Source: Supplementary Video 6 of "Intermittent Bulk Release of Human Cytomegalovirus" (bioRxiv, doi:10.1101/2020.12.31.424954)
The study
The authors use live fluorescence imaging and 3D correlative light and electron microscopy to study how HCMV particles acquire their envelope and leave infected human foreskin fibroblasts (HFF).

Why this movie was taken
It is one of two long time-lapses (Videos 6 and 7) made to follow viral material in living cells over a long span of infection. HFF cells were infected with HCMV-pp150-SNAP-gM-mScarlet-I at an MOI of 1, and were SNAP-labelled and imaged from 72 h post-infection. Green: pp150-SNAP, a capsid-associated tegument protein. Magenta: gM-mScarlet-I, a viral envelope glycoprotein. Overlap of the two looks pale or white. Spinning-disk confocal stacks (8 µm deep, 1 µm steps) were taken every 40 min; only the plane closest to the coverglass is shown, in a single merged panel. The printed clock is hh:mm, from 00:00 to 48:00. Scale bar 20 µm. White arrowheads were added by the authors to point out sites of interest.

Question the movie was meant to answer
How does the distribution of the two viral labels near the lower cell surface change over time, where, and with what timing?

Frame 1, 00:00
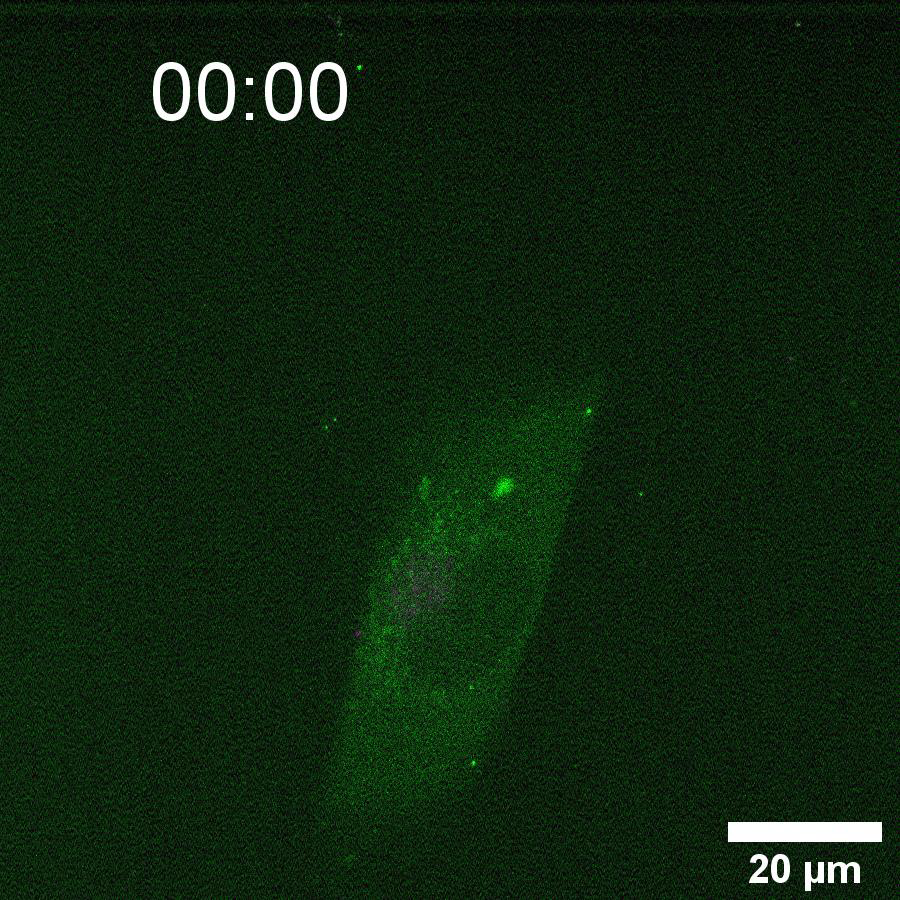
This human fibroblast is a virus factory late in infection, three days after HCMV entered. In HCMV infection generally, capsids are built in the nucleus, and pp150, a tegument protein that binds the capsid directly, is already present on nuclear capsids isolated from cells (PMC9600257). Capsids are then exported to the cytoplasm. Glycoproteins such as gM pass through the secretory pathway and gather with Golgi- and endosome-derived membranes in a juxtanuclear assembly compartment, around which the enlarged nucleus often wraps (PMC3447744). Capsids bud into such membranes to gain their envelope, and the enclosed particles must then reach the plasma membrane to be released. pp150 together with gM therefore suggests enveloped particles, though co-labelled spots could also be dense bodies or mixed membrane cargo. The movie asks where and when this material collects at the cell's underside.

At the start, the cell shows little sign of accumulation there. pp150 is mostly diffuse through the cytoplasm, finely granular on one side, and about half as bright over an oval that is probably the nucleus. gM is barely detectable, confined to a faint patch beside that oval, probably the assembly compartment. One compact pp150 body, about 4 by 2 µm, lacks obvious gM, so it may be a protein aggregate. The few isolated puncta in and around the cell could be virions or debris, and no large co-labelled cluster is present.

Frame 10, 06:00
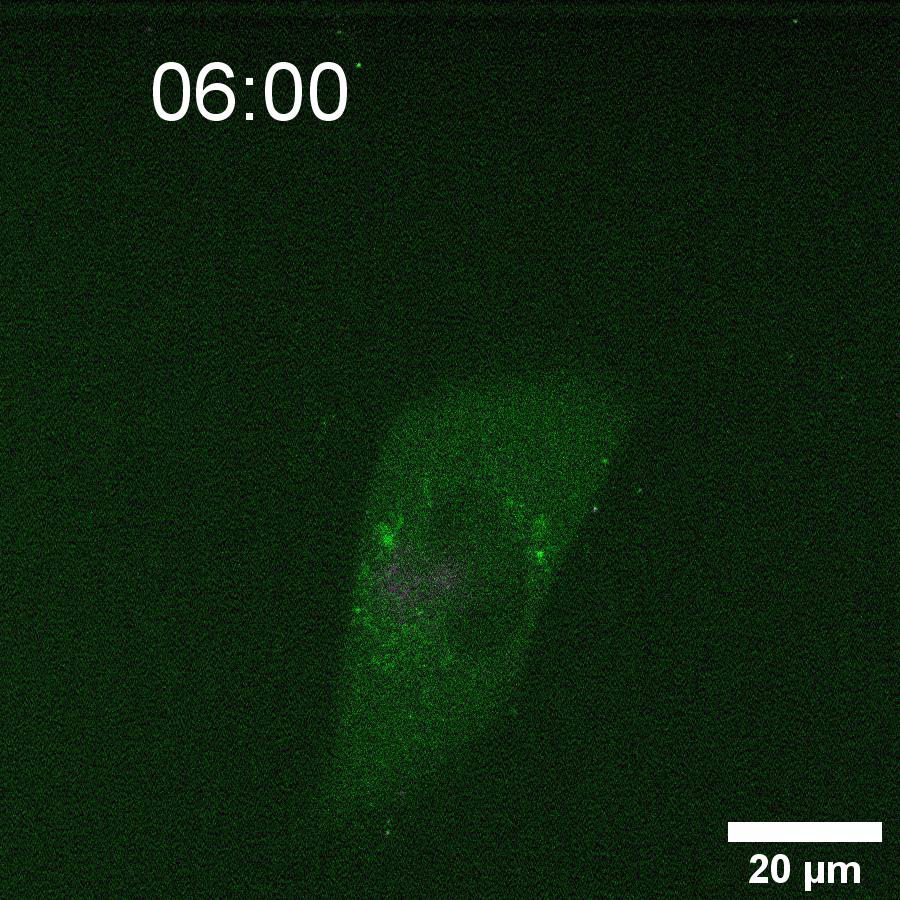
The cell is still rearranging viral material inside itself rather than collecting it at its underside: six hours on, no large cluster carrying both pp150 and gM has formed there. The gM patch stays beside the nucleus throughout, which supports its being the assembly compartment. From about 05:20 it extends across the edge of the dim nuclear oval, so the compartment is probably spreading beneath the nucleus or into a nuclear indentation.

The compact pp150 body changes shape and has granules trailing toward the nucleus at 01:20. It is still distinct at 03:20, elongated and closer to the nucleus; by 04:00 only a small, weaker clump remains near the nuclear margin. At 04:40 two compact pieces sit on the far side of the nucleus from the gM patch. Probably the body moved along the nuclear edge and broke up or partly left this plane, though the 40-minute interval does not prove identity. A rigid, static aggregate is therefore less likely. By 05:20, pp150 granules flank both sides of the nucleus, mostly without visible gM, and could be non-enveloped capsids or pp150-rich clumps. A tiny pale spot by the cell's margin may carry both labels, but one particle cannot establish release.

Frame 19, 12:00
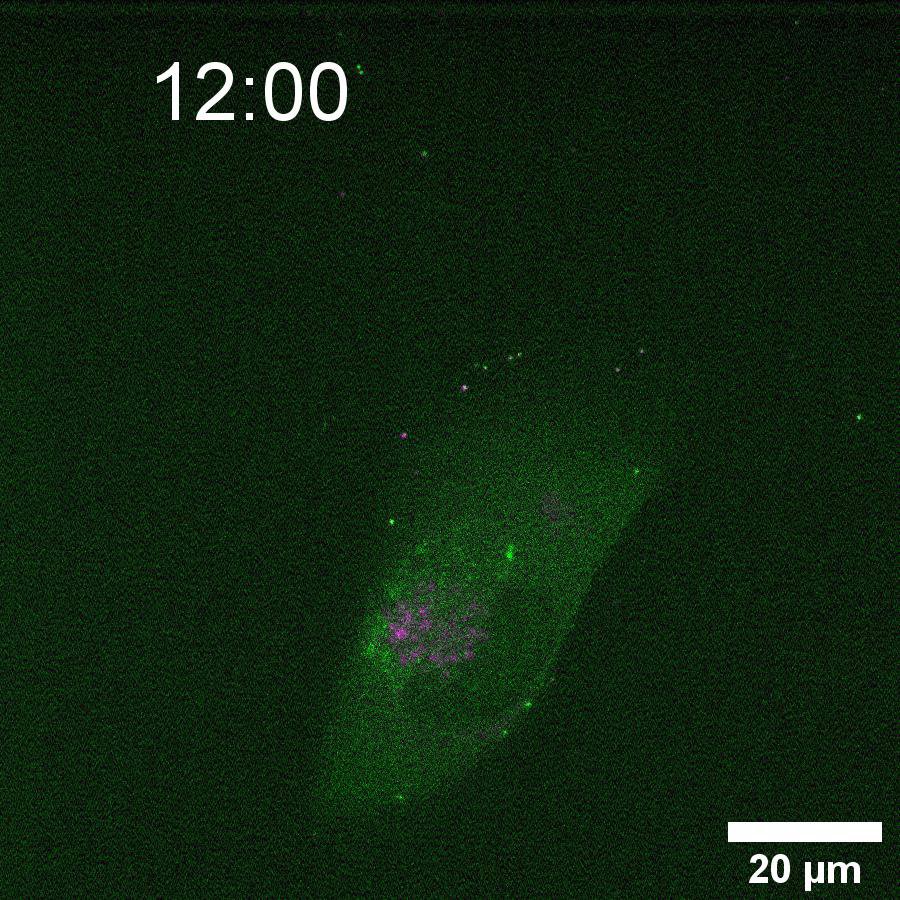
The assembly compartment is building up while small amounts of viral material appear at the cell's edge, but no large cluster carrying both labels has formed at the underside. The gM patch brightens gradually and, by 12:00, resolves into coarse grains beside the nucleus. gM-bearing membranes are probably accumulating there, though some of the gain could come from the compartment settling into this plane. From 08:00 gM also marks a faint separate patch across the nucleus from the compartment and a thin line along the nuclear edge, perhaps other secretory or nuclear-envelope membranes. pp150 granules persist mainly around the main gM patch, consistent with capsids gathering near envelope-donor membranes; budding itself is not resolved.

The nucleus begins to fill with pp150. At 08:00 it is about half as bright as the cytoplasm; by 12:00 part of it nearly matches, while gM over it stays lower. Across the nucleus, pp150 condenses into rod-like bodies that shift along the nuclear edge and are reduced to one small remnant by 12:00. Without visible gM, these are probably mobile pp150-rich clumps rather than enveloped virus.

From 08:00, more puncta dot the cell margin. As the upper edge recedes by 12:00, several, some carrying both labels, lie outside it near its former outline. They may be released particles left on the substrate or retraction fibres, but debris or particles from elsewhere remain possible.

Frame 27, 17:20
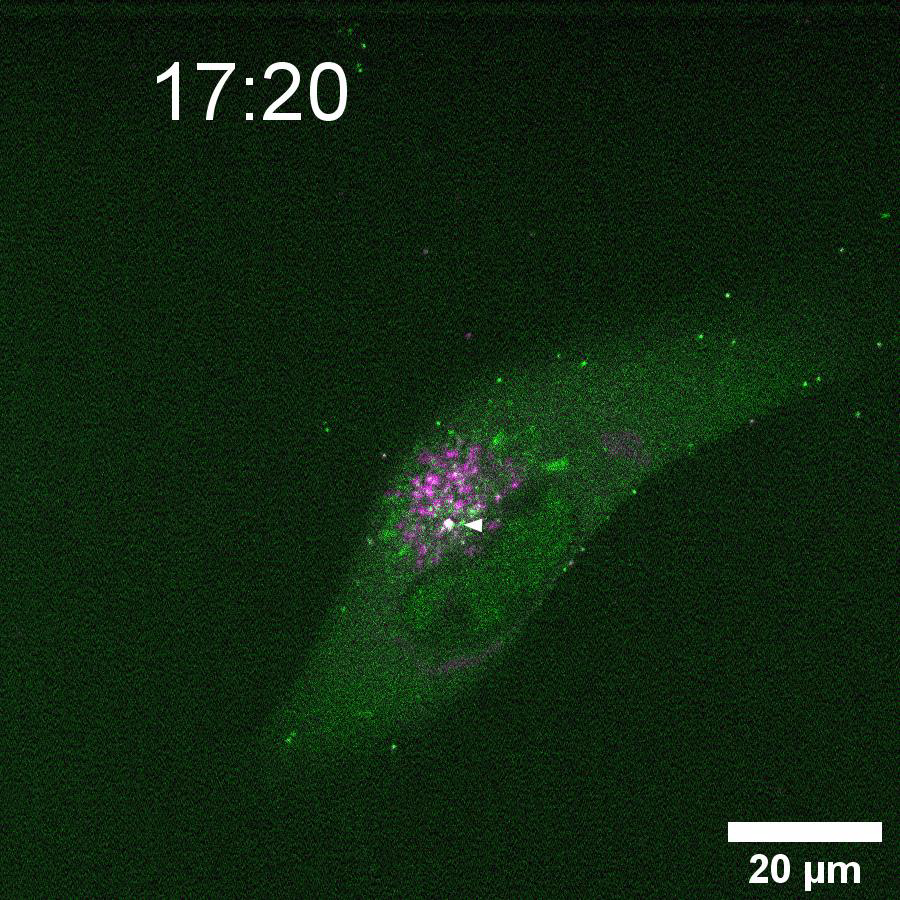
The assembly compartment now appears to be yielding material that carries both markers. Its gM membranes brighten and separate into coarse grains, and from 14:00 pale spots with pp150 appear among them, becoming more numerous by 16:40. Capsids are probably associating with gM membranes there, though envelopment itself is unresolved. By 16:40 an irregular body carrying both labels, almost 3 µm long, lies on the compartment's nuclear-facing side. At 17:20 a compact, bright body about 2 µm across sits at nearly the same place, beside the authors' arrowhead, although the compartment has moved 3–4 µm. It is far larger than one virion, so it is probably a cluster of particles, perhaps inside a large vesicle. Holding place while the compartment shifts could mean it is already attached below, but one interval cannot show this, and release is not seen.

Meanwhile the nucleus changes from dimmer to slightly brighter than the cytoplasm for pp150, and becomes lobed with a dark hole, while gM stays low over it. That contrast makes a simple focus change unlikely; pp150 or pp150-bearing capsids probably accumulate in the nucleus. Two pp150 rods without obvious gM persist beside it from 14:00, so their earlier shrinkage was probably movement out of plane. The cell extends a long process away from the compartment, with mostly pp150-positive puncta along its margins.

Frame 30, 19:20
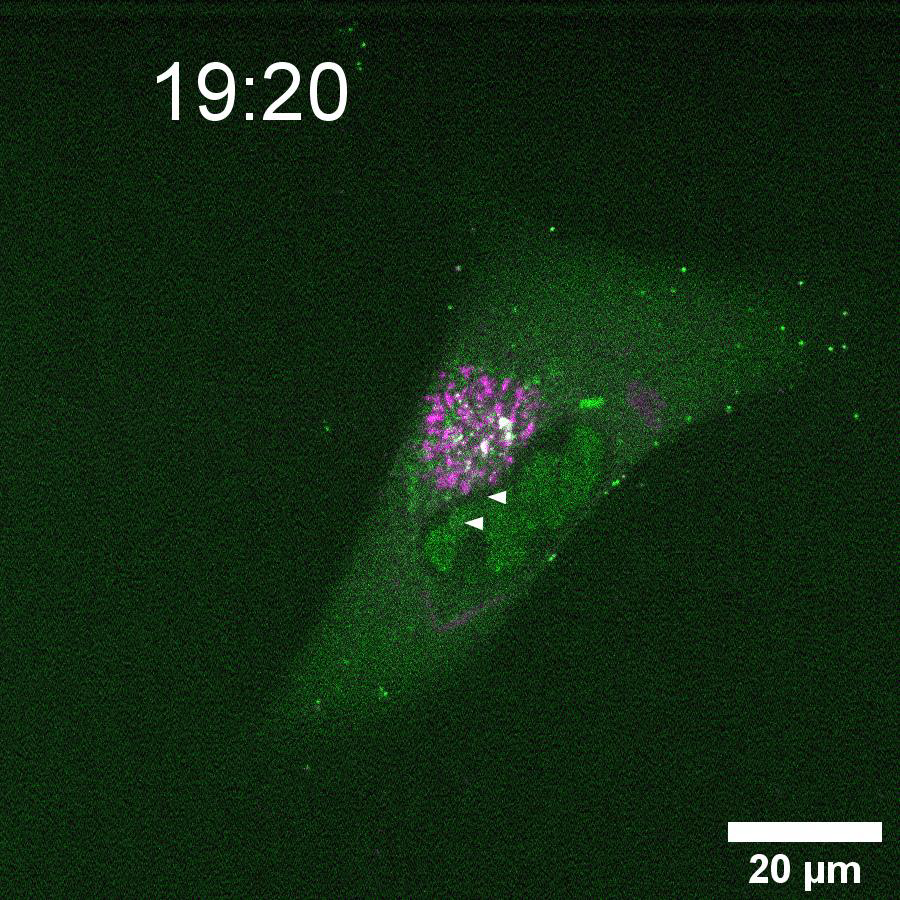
The assembly compartment is gathering more large bodies carrying both pp150 and gM, while the whole cell moves. The single body of 17:20 is no longer distinct at its own position by 18:00; two lie further on by then and about three by 18:40. By 19:20, two abut in an irregular mass with another close by, all on the compartment's nuclear-facing side. Repeated appearance there favours a local process, probably clustering of enveloped particles in large vesicles or fusion of such vesicles, though arrival from higher planes remains possible. The 40-minute interval prevents tracing which body is which.

The cell shortens its long process and, by 19:20, spreads a broad front on the compartment's side. The compartment shifts about 13 µm, half of it after 18:40, and the nucleus goes with it. The brightest bodies keep pace, so these at least are still cargo in the cell. The sites at the two oldest arrowheads come clear of the compartment by 19:20 with no bright body visible, though the nucleus now lies close over them. The 17:20 body may therefore have been carried forward, or dispersed or discharged there. No release is seen. One pp150 rod persists beside the nucleus, still without obvious gM.

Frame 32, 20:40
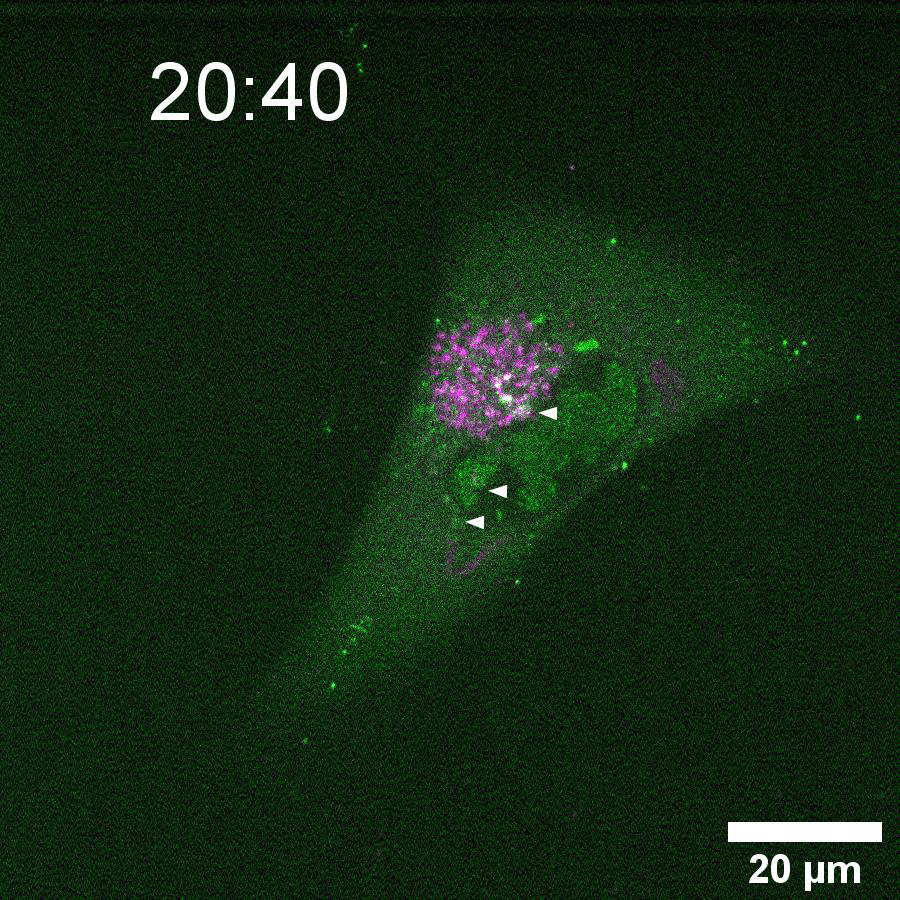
The assembly compartment still holds large pp150- and gM-positive bodies while the cell carries it forward, now more slowly. The compartment advances about 10 µm, 5 µm in each interval, with the nucleus and toward the broad front. At 20:00 the bodies look dimmer and more diffuse, with a hazy patch carrying both labels at the nuclear-facing edge. By 20:40 compact bodies reappear in a short chain beside that patch, marked by the authors' newest arrowhead.

The pp150 rod beside the nucleus dims and recovers at the same time, so part of this change is probably vertical movement through the single plane. It need not mean that the bodies dispersed and re-formed. The patch could be another cluster forming or lying slightly out of focus. Its return to the same side supports a persistent local gathering site, but fusion is unresolved. None is seen reaching the plasma membrane or being released. A second pp150 rod borders the compartment without obvious gM.

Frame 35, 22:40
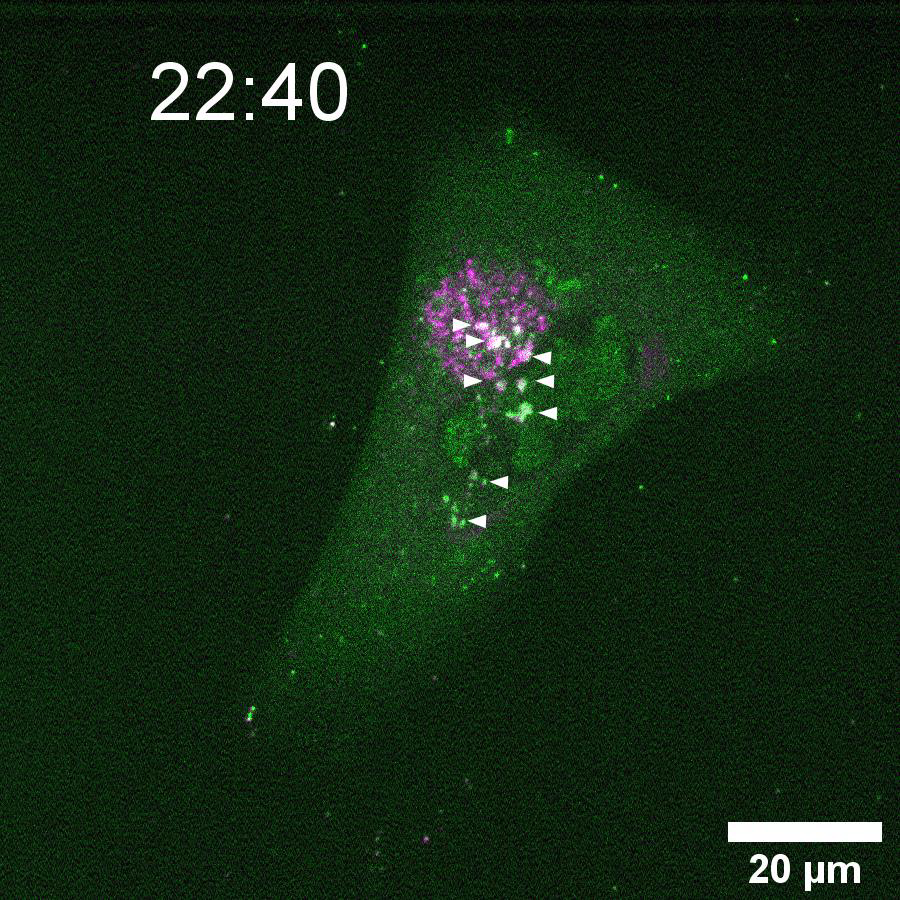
The cell is now leaving bodies that carry both pp150 and gM behind as its assembly compartment moves on. The compartment advances about 9 µm, but the hazy patch at its nuclear-facing edge stays at its stationary arrowhead. It clears the compartment by 21:20, then looks brighter and irregular through 22:40, with pp150 roughly doubling; material on bare glass also brightens between 22:00 and 22:40, so part of this is focus. Two smaller bodies at the rear margin at 22:00 hold position too, and are outside it by 22:40. This fixed position suggests attachment at the lower surface, probably clusters discharged by vesicle fusion and trapped against the glass. Vesicles docked but not yet fused would look similar.

Spots, some carrying both labels, also become clearer near the two oldest arrowheads, which mark where the compartment sat hours earlier. Some material was therefore probably deposited then and hidden under the nucleus or out of focus. Other bright bodies lie within the compartment's outline, and whether they are inside it or already fixed beneath it cannot be told. The whole cell is also spreading: its footprint in this plane grows by about a fifth in these two hours.

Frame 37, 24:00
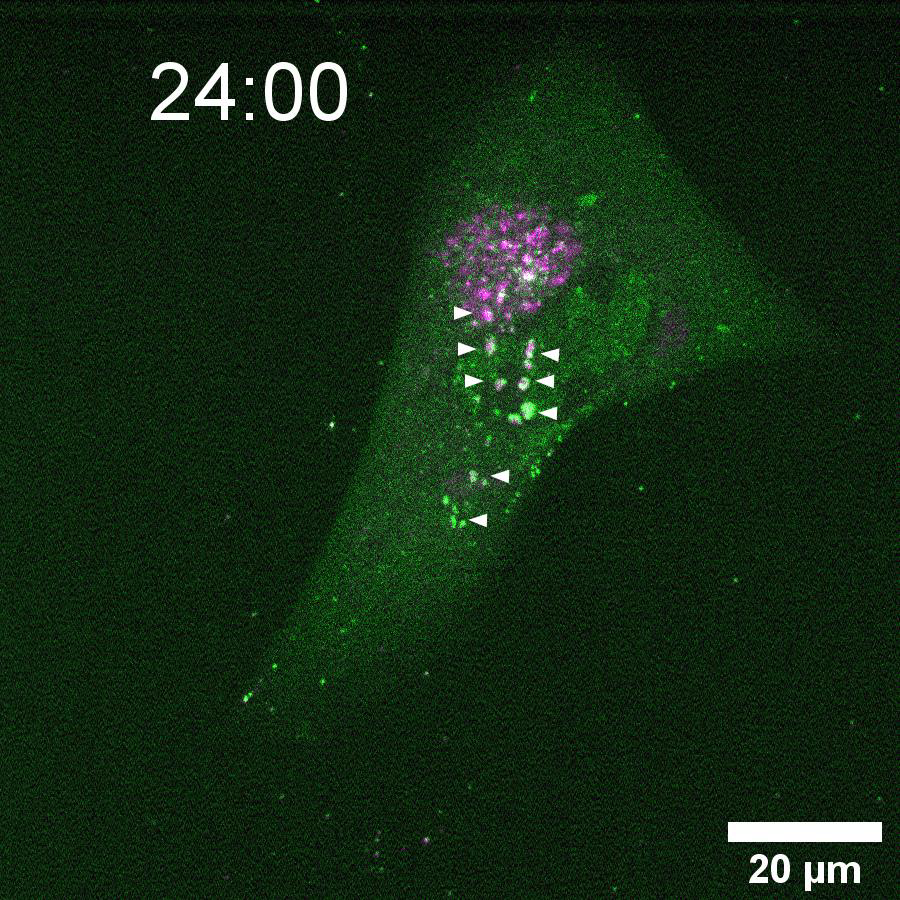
The cell keeps depositing bodies carrying both pp150 and gM beneath its assembly compartment, leaving a trail as it migrates. The compartment advances roughly 12 µm, mostly after 23:20, and two more bodies emerge from its rear without following it: one is at its edge by 23:20, the second is clear by 24:00. A third is marked at its trailing margin. Bodies that overlapped the compartment's outline at 22:40 were therefore probably already fixed below it.

The earlier deposits hold position, and the irregular patch resolves into a rounded body with a smaller neighbour. Repeated emergence along the path of travel supports successive delivery of particle clusters to the lower surface, though membrane fusion itself is unseen. The newest bodies look richer in gM and the oldest in pp150: the pp150-to-gM signal ratio rises from about 0.6–0.8 in the newest to 1.8 in the irregular patch. Loss of vesicle-membrane gM after fusion could do this, but in that patch gM holds steady while pp150 gains, so added pp150, unequal cargo or focus fits at least as well. Another bright cluster remains inside the advancing compartment.

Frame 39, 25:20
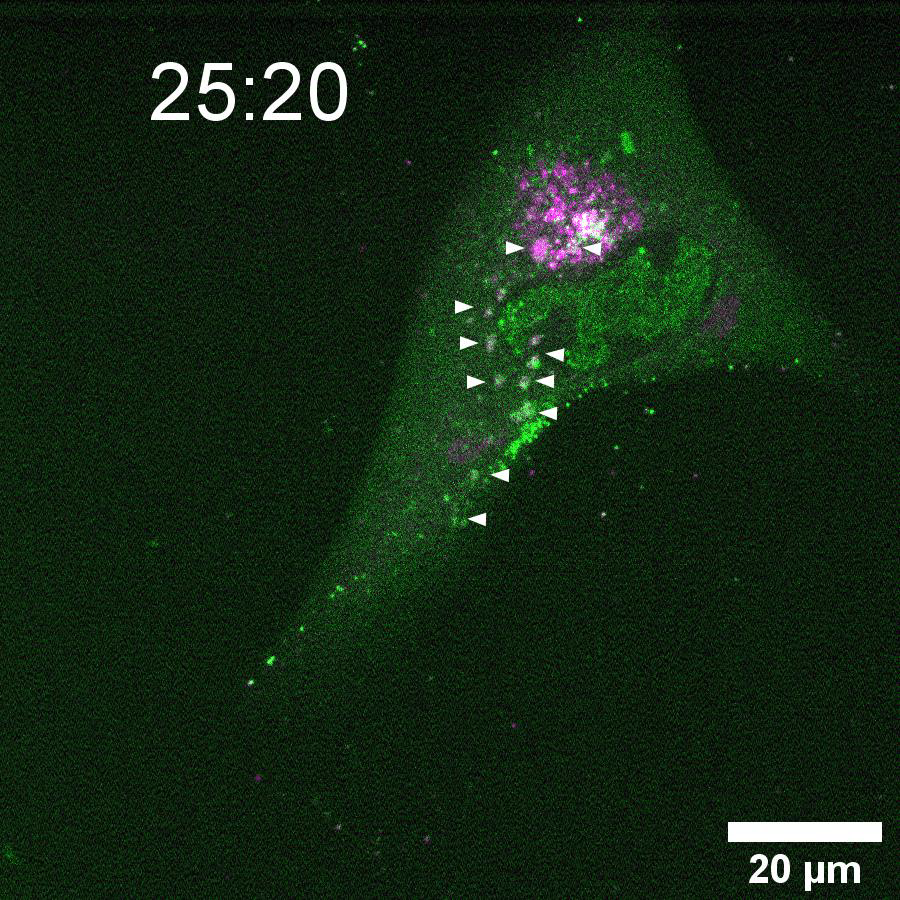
The cell keeps laying down bodies carrying both pp150 and gM as its assembly compartment moves on. The compartment advances about 15 µm in two large steps, and the body at its trailing margin at 24:00 stays put and is left clear of it by 24:40. More bodies gather inside meanwhile: several bright ones by 24:40, then a large irregular cluster and a rounder, gM-rich body nearly 4 µm long by 25:20. The latter lies close to a position already marked at 24:40, so it may already be anchored below while the compartment passes over it, but its changed look leaves its identity uncertain.

The concave cell edge draws in by a few micrometres toward the older deposits, yet does not drag them, strengthening the case for attachment to the substrate. Most deposits look dimmer and one grainier at 25:20. Isolated particles on bare glass dim at the same time, so this is focus rather than particles spreading. pp150 puncta without obvious gM crowd into a band at the retracting edge, probably swept together there.

